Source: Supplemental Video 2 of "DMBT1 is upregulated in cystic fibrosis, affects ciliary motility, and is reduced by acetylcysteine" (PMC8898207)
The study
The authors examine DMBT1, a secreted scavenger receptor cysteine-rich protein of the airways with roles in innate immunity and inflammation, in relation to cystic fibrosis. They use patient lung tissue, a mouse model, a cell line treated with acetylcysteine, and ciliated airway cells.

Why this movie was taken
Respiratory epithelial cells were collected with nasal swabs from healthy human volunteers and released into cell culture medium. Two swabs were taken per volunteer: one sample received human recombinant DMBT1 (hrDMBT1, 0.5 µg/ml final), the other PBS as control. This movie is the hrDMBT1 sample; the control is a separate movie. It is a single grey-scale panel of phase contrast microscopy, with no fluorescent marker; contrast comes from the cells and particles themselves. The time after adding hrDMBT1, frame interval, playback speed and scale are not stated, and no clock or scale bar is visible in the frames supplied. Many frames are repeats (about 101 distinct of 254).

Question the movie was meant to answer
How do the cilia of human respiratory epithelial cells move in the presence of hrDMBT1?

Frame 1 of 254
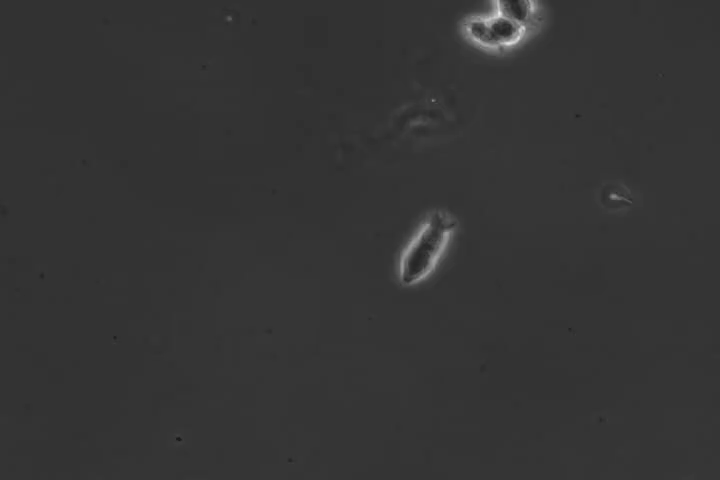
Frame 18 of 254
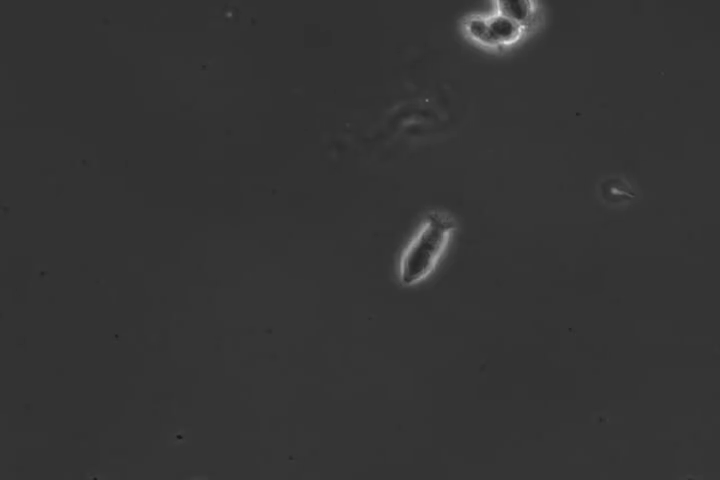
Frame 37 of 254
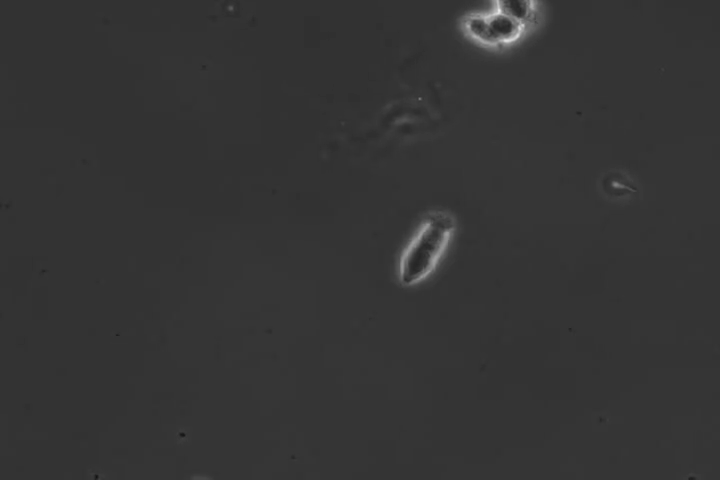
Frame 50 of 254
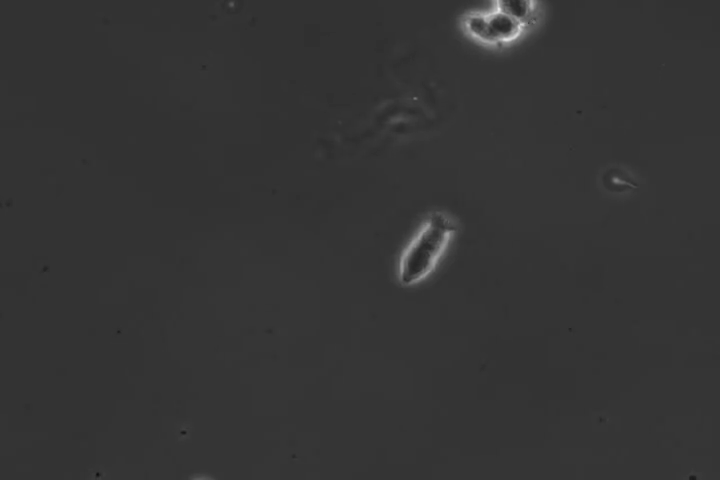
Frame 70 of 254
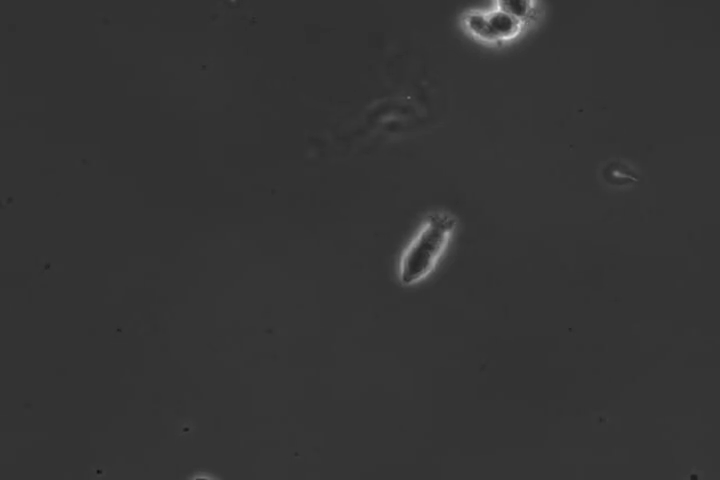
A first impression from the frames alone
Slow, very regular ciliary cycle in two separate cell bodies with hrDMBT1 present. The right-edge cilia of the central cell are lowest near frames 10, 50, 92, 129, 169 and 210. The intervals are 40, 42, 37, 40 and 41 frames, with no trend. The cluster's fringe flickers about every 33 frames. The notes give about 10 and 17 frames for the control movie. If both files were recorded and played alike, the axonemes here cycle two to four times more slowly, yet rhythmically and without arrest. That would fit a change in dynein rate or in mechanical load better than sticking or death (inference). Aliasing is the main rival. With about 101 distinct images in 254 frames, one cycle spans roughly 16 distinct images. A fast beat would look this slow only if its rate stayed within about 6% of a multiple of the capture rate, and the cluster would also have to lie close to such a multiple. Cell grouping, health, temperature and donor could also differ.

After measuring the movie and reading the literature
Airway cilia beat slowly with DMBT1 added
In the film of nose cells given the airway protein DMBT1, one cell's cilia beat rhythmically but take about two to four times more frames per beat than cilia in the untreated film, a slowing the paper already plots.

In the hrDMBT1 film, the cilia of one isolated cell (1 of 1) beat slowly and steadily. The ciliary tip at the right edge is lowest at frames 11, 51, 92, 129, 169 and 211, five intervals of 37-42 frames. The tuft spectrum peaks at 39 frames and the cell body rocks at the same period. Other cilia in the tuft add a 22-frame component.

The neighbouring cluster supports this less well. Its body rocks every 27 frames. Its fringe gives 30-35 frames depending on the analysis, and barely stands above the surrounding spectrum. The reported 33-frame rhythm is therefore only partly confirmed.

In the PBS film, the one beating group shows clear peaks at 10.2 and 17.4 frames, so the treated cell takes 2.3-3.9 times more frames per beat. One result pointed the other way: a second control object wobbles weakly at 35 frames. It has no visible cilia and no such intensity peak, so it is probably not beating.

The comparison needs equal time per frame, and the capture rates are missing. Brownian wandering of drifting specks offers a rough clock. Five treated and four control specks wander alike, but the 95% interval of the ratio is 0.34-1.79, so a two-fold playback mismatch is not excluded. Aliasing is disfavoured by sharp, smoothly moving cilia but not excluded.

The slowing is not new. Fig. 4 plots about 7 Hz in controls and 1.3 Hz with hrDMBT1, and the text says motility decreases. The paper also describes 'irregular beat waves'. In this cell the timing is steady, with phase scatter of 0.03-0.07 cycles, much like a control cell at 0.05-0.07. Because 'irregular' may mean waveform or coordination, which I did not measure, this is not a contradiction of the paper.

Cause and mechanism are untested. The first reader's preference for dynein rate or load over sticking is not supported by any measurement here; only complete arrest is excluded, for the cilia seen. A detached cell may beat slowly in any case (Thomas 2009, as cited in PMC10527713), and cooling slows nasal cilia (PMC4324059).

Verdict: a real slow cycle in one treated cell, weaker evidence in one cluster, and a main result already plotted in the source paper. What remains is a steady rhythm in a single cell, of low interest.

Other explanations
1) Slow because the cell is detached or damaged, 20-30%. For: the clearest case is one single cell, and the control has no comparable single ciliated cell. PMC10527713 (opened) cites Thomas et al. 2009 for lower beat frequency in disrupted epithelial edges. Against: the treated cluster also rocks slowly, and the control group is detached too.
2) Temperature or sample age, 10-20%. For: nasal cilia are slower at 15 than 37 degrees C (PMC4324059); no assay temperature in the passages read. Not testable in these movies.
3) Different capture or playback rate, about 15%. Against: Brownian slopes overlap. For: the bootstrap interval includes a 2-fold mismatch.
4) Aliasing of a fast beat, about 10-15%. Against: smooth motion, two different slow periods. Without the capture rate it cannot be excluded; it could also affect Fig. 4 because no counting method is described in the passages read.
5) Drift or encoding artefact, under 2% for the cell (it drifts about 1.3 px in all, a check, and the ciliary movement is visible); about 20% for the weak fringe rhythm, since that cluster drifts 21 px, leaves the frame and its period depends on the analysis.
6) Donor difference, open: the text does not say that the two movies share a donor.
These rivals overlap and are not meant to sum to 1.

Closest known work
PMC8898207 (source, opened): nearest known result; same protein, cells and assay, slowing plotted. Left over: steady timing in one treated cell.
PMC10527713 (opened): healthy nasal brushings; cites Thomas 2009 for slower, more dyskinetic beat in disrupted edges; no DMBT1. Thomas 2009 itself was not opened.
PMC8305583 (opened): healthy nasal cilia about 12 Hz at room temperature at 0 h; no DMBT1; measurements below 7 Hz discarded.
PMC4324059 (opened): slower nasal cilia at 15 than 37 degrees C; no DMBT1.
PMC5440049 (abstract opening only): DMBT1 suppresses bacterial twitching; a different motility.
Three searches on DMBT1/gp-340 with cilia found no other paper on that effect; this is a search result, not proof of absence.

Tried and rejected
Whole-frame difference spectrum: dominated by a 4-frame component, probably encoding, so unusable for beat rate. First automatic tracker gave no output; local following and hand-chosen specks replaced it; the static specks are taken as dust and the registration of the tailed object at right failed. Peak-interval CV (0.07 treated, 0.22-0.31 control) suggested a less regular control, but those regions mix two rhythms and phase analysis removed most of the difference. A low/high-frequency power ratio was tried as a beat test and rejected, because objects without a beat peak score 5-12. Absolute Hz not claimed: no scale or clock.

